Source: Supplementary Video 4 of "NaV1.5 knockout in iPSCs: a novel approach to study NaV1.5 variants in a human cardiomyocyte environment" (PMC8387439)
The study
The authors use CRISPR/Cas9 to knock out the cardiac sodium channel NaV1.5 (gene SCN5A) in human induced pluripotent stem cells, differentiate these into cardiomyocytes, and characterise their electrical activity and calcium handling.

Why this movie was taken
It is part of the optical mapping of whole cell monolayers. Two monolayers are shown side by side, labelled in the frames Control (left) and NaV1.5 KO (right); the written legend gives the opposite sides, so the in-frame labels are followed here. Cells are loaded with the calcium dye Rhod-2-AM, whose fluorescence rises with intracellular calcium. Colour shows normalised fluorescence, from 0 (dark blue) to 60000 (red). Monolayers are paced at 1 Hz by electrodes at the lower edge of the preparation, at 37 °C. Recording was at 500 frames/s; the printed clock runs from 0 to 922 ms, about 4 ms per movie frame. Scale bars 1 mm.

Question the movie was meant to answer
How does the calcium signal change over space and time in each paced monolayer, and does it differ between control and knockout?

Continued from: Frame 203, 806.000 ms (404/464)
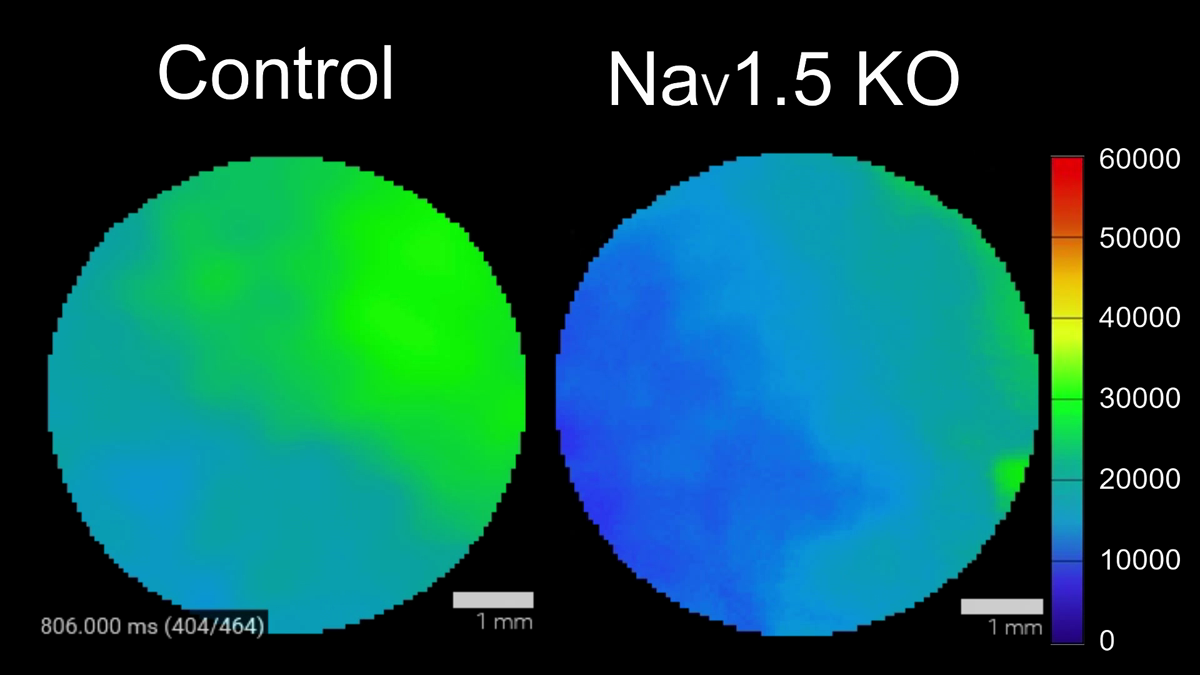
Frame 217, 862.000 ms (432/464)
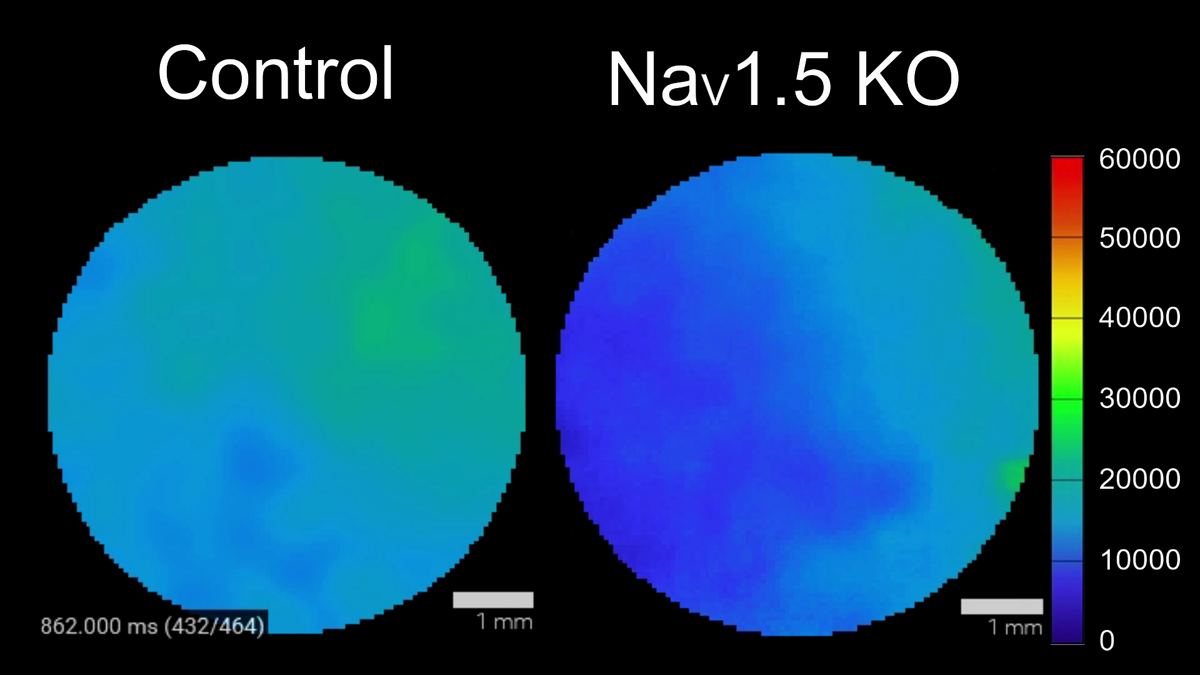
Both sheets are still emptying their cytosol of calcium, and the control's late-relaxing cells are now closing on the rest. Over 56 ms, control Rhod-2 fell by about a third among the far cells, to roughly 19,000–22,000, against about 15–20% on the entry side, to 13,000–15,000. The diagonal gradient is therefore flattening, which favours staggered onset of relaxation over persistently weak SERCA or exchanger removal in the far cells. At this pace they would be down to about 7,000–8,000 at the next stimulus, close to the control's starting signal.

Knockout entry-edge cells, at about 6,000–8,500, are almost back in diastole, while the far flank still holds 15,000–19,000 and its last pocket about 24,000. If the next wave is equally slow, those far cells would gain nearly 180 ms of extra recovery before firing again, so late firing need not shorten their rest. The old-notch step persists at about 3,000.

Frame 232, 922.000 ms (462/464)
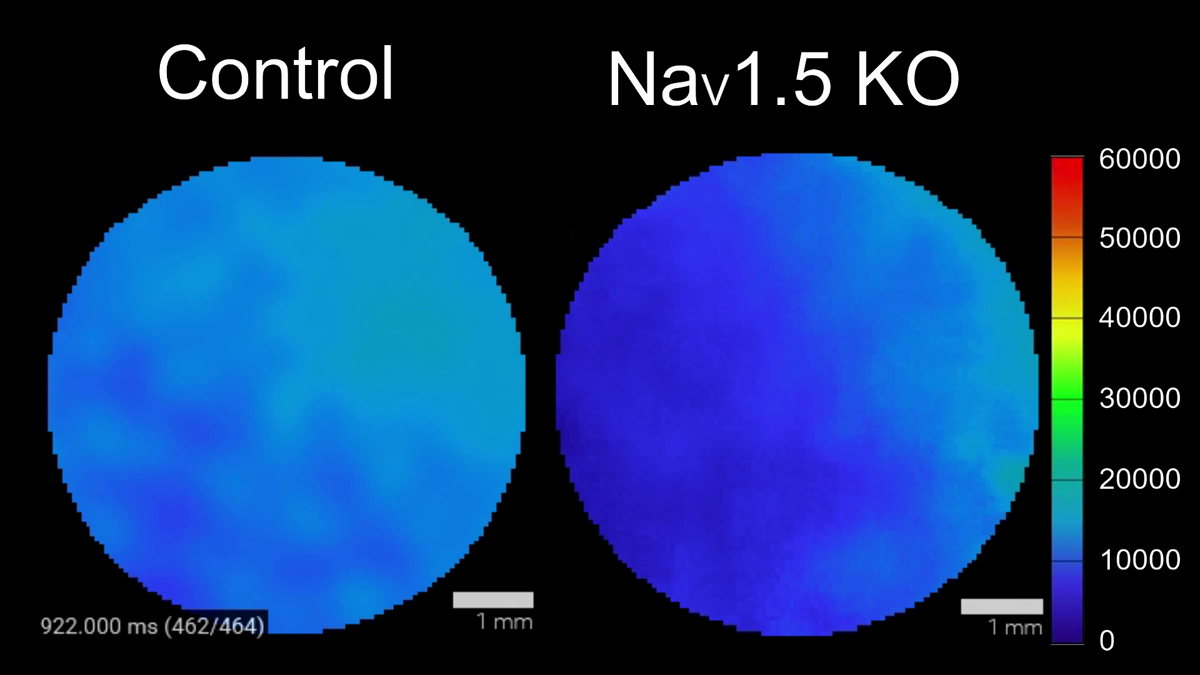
Both sheets are close to diastole, with removal by SERCA and sodium-calcium exchange still tapering and no second wave by the end of this beat. In 60 ms control far cells fell by about a quarter, to roughly 14,000–15,500, and the entry side reaches 9,500–12,500 with flickering patches. At that pace the far cells would hold about 10,000 at the next stimulus, so incomplete removal could explain the control's raised starting signal.

Knockout entry-edge cells rest at about 3,000–5,000, while the far flank still holds 12,000–15,000 and its last pocket nearly 17,000. The same extrapolation leaves the far flank near 10,000 at the next stimulus, above its starting level of about 4,000, so the preceding interval, baseline or normalisation may have differed. The old-notch step has faded to about 2,500.

Overall, the clearest knockout difference is about fourfold slower recruitment. Once fired, early and late knockout cells run through nearly the same calcium transient, which rises much like the control's but ends sooner. That earlier relaxation is suggestive from one pair of sheets.

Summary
Excitation spreads between coupled cardiomyocytes. Each excited cell normally admits calcium, triggers sarcoplasmic reticulum release, then clears calcium through SERCA and sodium-calcium exchange. Rhod-2 shows the resulting rise and fall, not voltage or these individual proteins.

Both sheets began at low calcium and started firing at one edge within about 10 ms. The control recruited its far edge by about 46 ms (roughly 14 cm/s), then filled almost uniformly. The knockout front advanced at 3–4 cm/s without failing, reaching the last far-rim cells only at about 180–206 ms. Those cells still filled, and by about 340–360 ms both sheets were near the top of their range.

The knockout's entry-edge cells began relaxing around 350–360 ms, followed by its far flank at roughly 460–490 ms. The control stayed high until about 400–530 ms, then relaxed along a diagonal gradient. By 922 ms both sheets were near rest, with calcium still falling on their far sides.

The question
The movie partly answers the question. The spatial difference is clear for this pair: at 126 ms the control is uniformly high, while the knockout is still split between active and diastolic cells, and its recruitment is about fourfold slower. By 302 ms every knockout cell in view has fired, so calcium transients persist without NaV1.5. Timed from its own firing, a knockout cell's calcium rises along nearly the same curve as a control cell's over the first 60 ms. Slow, sustained conduction fits loss of the main depolarising current. The knockout also relaxes earlier: its cells stay above mid-scale for about 510 ms, against about 700 ms in the control.

Amplitude and resting calcium remain unresolved, because the signal is normalised and the knockout clips at the ceiling. One beat from one sheet per genotype cannot exclude differences in coupling, density or maturity.

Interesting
First, the knockout wave crosses the whole sheet without fading, so another inward current probably regenerates it. The paper's voltage map (Supplementary Video 3) shows a comparably slow, unbroken wave, about 2 cm/s against 13 cm/s, so the delay lies in excitation. I am fairly confident of regeneration but not of L-type calcium current as its source. Graded nifedipine, then tetrodotoxin, could separate calcium from residual sodium current.

Second, relaxation follows firing in the knockout but not in the control. Knockout rises and falls through mid-scale are each spread over about 140 ms, so early and late cells have near-equal transients. The control fired within about 30–40 ms, yet its relaxation spans about 130 ms, with longer transients in far cells. In the voltage map the knockout repolarises much sooner, in firing order, while the control repolarises within about 50 ms. Early repolarisation may therefore end the knockout transient, and the control's diagonal may lie in calcium removal, though these may be different sheets. Simultaneous voltage and calcium mapping, with pacing from the opposite edge, would test this.

Third, a notch in the knockout front travelled at only about 2 cm/s and left a calcium step that lasted into recovery. Cells beyond it had ordinary transients, whereas the bulge's cells beside it filled faster and relaxed about 50 ms early. The step may mark weak coupling exposed by low depolarising current, next to a patch with different electrical or calcium handling; I am unsure. Repeated mapping, then connexin-43 and alignment staining there, could test this.

